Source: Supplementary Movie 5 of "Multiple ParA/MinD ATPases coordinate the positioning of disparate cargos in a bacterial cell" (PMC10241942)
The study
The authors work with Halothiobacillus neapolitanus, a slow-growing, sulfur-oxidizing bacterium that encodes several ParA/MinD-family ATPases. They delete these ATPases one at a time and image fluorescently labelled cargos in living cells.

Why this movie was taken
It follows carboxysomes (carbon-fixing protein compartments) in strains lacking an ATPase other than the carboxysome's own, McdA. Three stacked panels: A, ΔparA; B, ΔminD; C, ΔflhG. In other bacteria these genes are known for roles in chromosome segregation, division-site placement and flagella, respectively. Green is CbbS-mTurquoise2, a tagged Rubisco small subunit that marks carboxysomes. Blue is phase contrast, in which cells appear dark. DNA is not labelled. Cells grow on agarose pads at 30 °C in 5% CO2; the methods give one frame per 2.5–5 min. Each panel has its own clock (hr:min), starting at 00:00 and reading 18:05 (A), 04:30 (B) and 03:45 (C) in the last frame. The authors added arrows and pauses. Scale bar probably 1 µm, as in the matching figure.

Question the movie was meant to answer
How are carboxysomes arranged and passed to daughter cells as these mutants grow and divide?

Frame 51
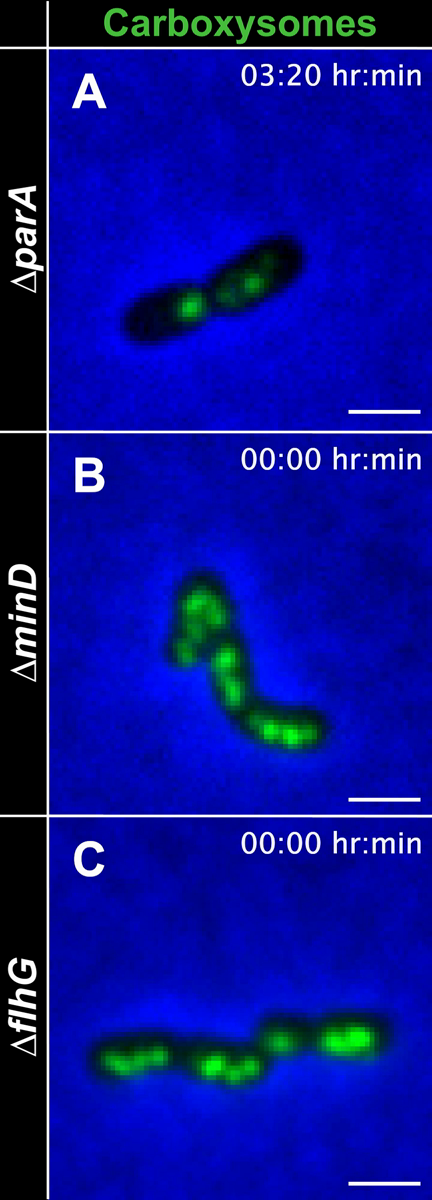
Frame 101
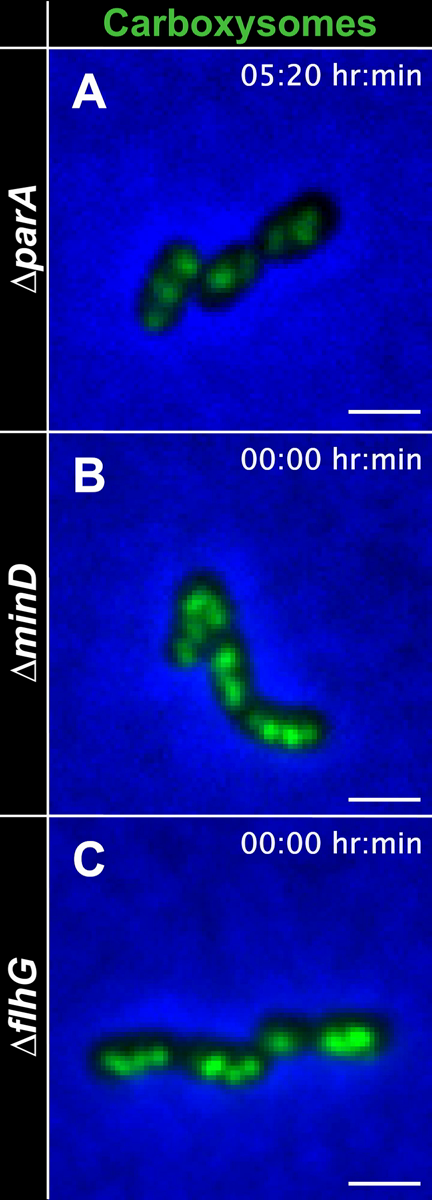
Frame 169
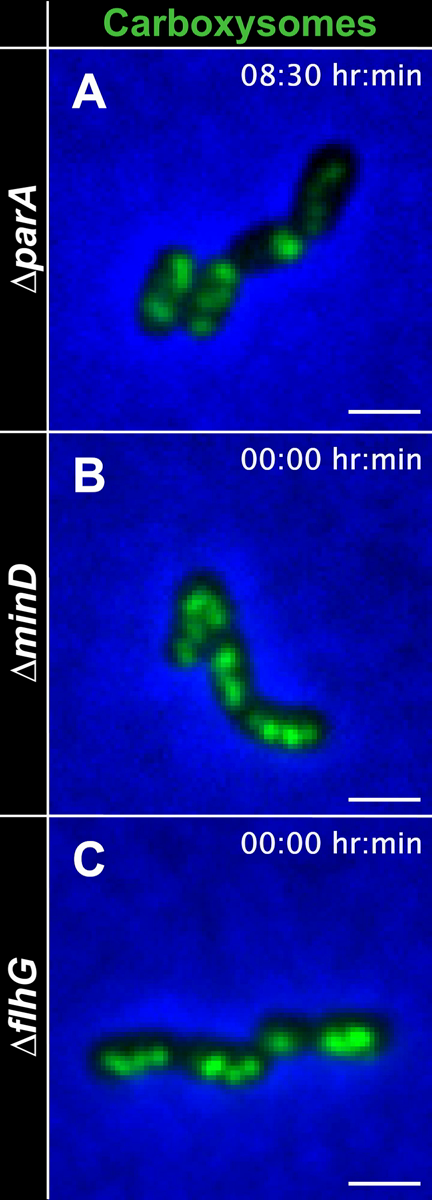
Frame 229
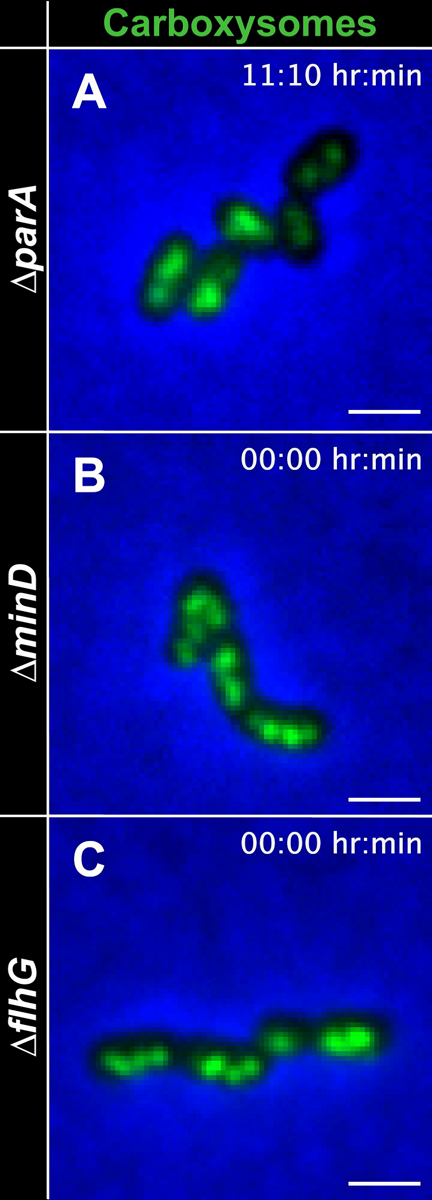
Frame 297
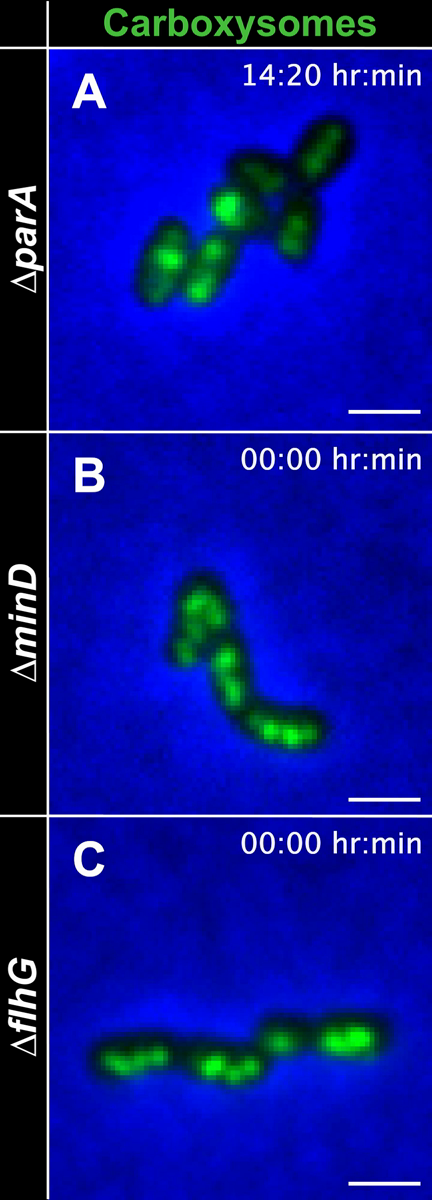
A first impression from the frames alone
Slow gathering then sudden release of carboxysomes at the septum, repeated at five successive divisions. Seen: after each of the first five divisions, one daughter first holds spread CbbS foci. These are then drawn into one tight spot against its sister (clock A 03:20, 05:50, 08:30, 11:50, 15:05), and the signal soon spreads again. The sister never shows this. A random loss of McdA activity would not favour one daughter and the same pole every time. Inference: McdA-bound DNA leaves through a closing septum, and the carboxysomes follow until they are too large to pass. If so, the carboxysomes act as a live reporter of late DNA transfer between daughters, perhaps by a DNA pump of the FtsK type. DNA is unlabelled.

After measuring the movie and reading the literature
Carboxysomes pile up at division sites, then scatter
In one family of bacteria that cannot share out its chromosome, at five divisions in a row the carbon-fixing compartments of one daughter gather over roughly half an hour to an hour into a clump against the closing division wall and spread again within about 5 to 10 minutes, as the source paper already describes.

The decisive test is missing: DNA and carboxysomes are never filmed in the same cell, and no pump or septum-block experiment exists in these files.

What is seen is clear. In one ΔparA family, 5 of 5 arrowed divisions have one daughter whose carboxysomes gather at the pole facing its sister and then spread. The septal third of that daughter reaches 0.71-0.78 of its signal, and peak brightness rises about 1.6- to 2.5-fold, with one event saturated. Release takes one or two 5-minute samples, and summed signal is kept in four events. The sister never passes 0.7 (0 of 93 samples, all five events).

Several measurements soften the story. Wild-type daughters also stay below 0.7 (0 of 56 samples, two divisions), but one reaches 0.66. Events four and five are irregular, and event three starts biased to the septum. Signal dips at release in event four. A sixth division of the lineage shows no bundle before the panel ends. The five events share one persisting cell line, so they are not independent. Gathering starts during constriction, not clearly after division. The long dwell on screen is partly inserted pauses.

One event in ΔminD and one in ΔflhG look alike, though the ΔflhG release is gradual. Carboxysomes without McdA stay at the poles.

The explanation is mostly right and already published. The paper says carboxysomes bundle beside the division plane as a missegregated chromosome is spooled through the septum, are scraped off, and are explosively released. Figure 5b appears to show the first two of these events with a drawing of departing DNA, and this movie's legend says the same.

The best support is one other ΔparA cell with stained DNA. Its nucleoid leaves the far pole and crosses into one daughter, the share left behind falling from about 0.39 to 0.03 in roughly an hour (Supplementary Fig. 2g). Direction and pace resemble the carboxysome sweep. That these daughters lost their DNA, and that carboxysomes ride on it, remain inference.

The motor is untested. The reader suggests FtsK, and in E. coli FtsK pumps trapped chromosome between daughters (PMC5345879). Passive withdrawal would look the same here. The paper's searched text does not mention FtsK, so this is the only addition, and it is a hypothesis.

Verdict: confirmed in one family, explanation partly supported, already in the source paper, low interest as a new finding.

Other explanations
1. Same DNA withdrawal without a pump (retraction, squeezing by the septum): a variant of the best explanation, about 35-45% given withdrawal. For: withdrawal starts during constriction. Against: almost complete clearing. Not separable here.
2. Local attraction to the septum or new pole without DNA movement, about 10%. For: one wild-type half reaches 0.66. Against: 0 of 56 wild-type and 0 of 93 sister samples pass 0.7.
3. Random loss of McdA activity, about 5%. For: ΔmcdA makes bright polar clumps (Supplementary Fig. 4). Against: always the septal pole in 5 of 5, and reversible, whereas ΔmcdA clumps stay put.
4. Focus, bleaching, display scaling or edited pauses, under 3%. Against: signal moves within a cell and total is kept in 4 of 5 events; pauses excluded.

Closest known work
PMC10241942 (opened): the same movie, observation and explanation. Left over: event-by-event numbers and the suggestion of a pump.
PMC5345879 (opened in part): in E. coli dividing over an unsegregated nucleoid, FtsK pumps up to 80% of the chromosome across, and HupA label appears to be removed from the pumped DNA. Same: late DNA transfer. Differs: no carboxysomes; FtsK identified.
PMC12204374 (opened in part): McdA-McdB binding and carboxysome positioning; my word search found no septal bundling.
PMC12506020 (abstract only): nucleoid compaction affects carboxysome placement in a cyanobacterium.

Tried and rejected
Five independent replicates: rejected, one persisting lineage. Bleaching or loss at release: rejected in 4 of 5, open in E4. Septal share as a sole criterion: rejected, as a wild-type half reaches 0.66. Claim that the far half empties over 30-50 min: withdrawn; in E1 the far third is down to 0.03 about 15 min after frame 44. A check failed on an import and was redone as a check. A bundle at the sixth division was sought and not found.

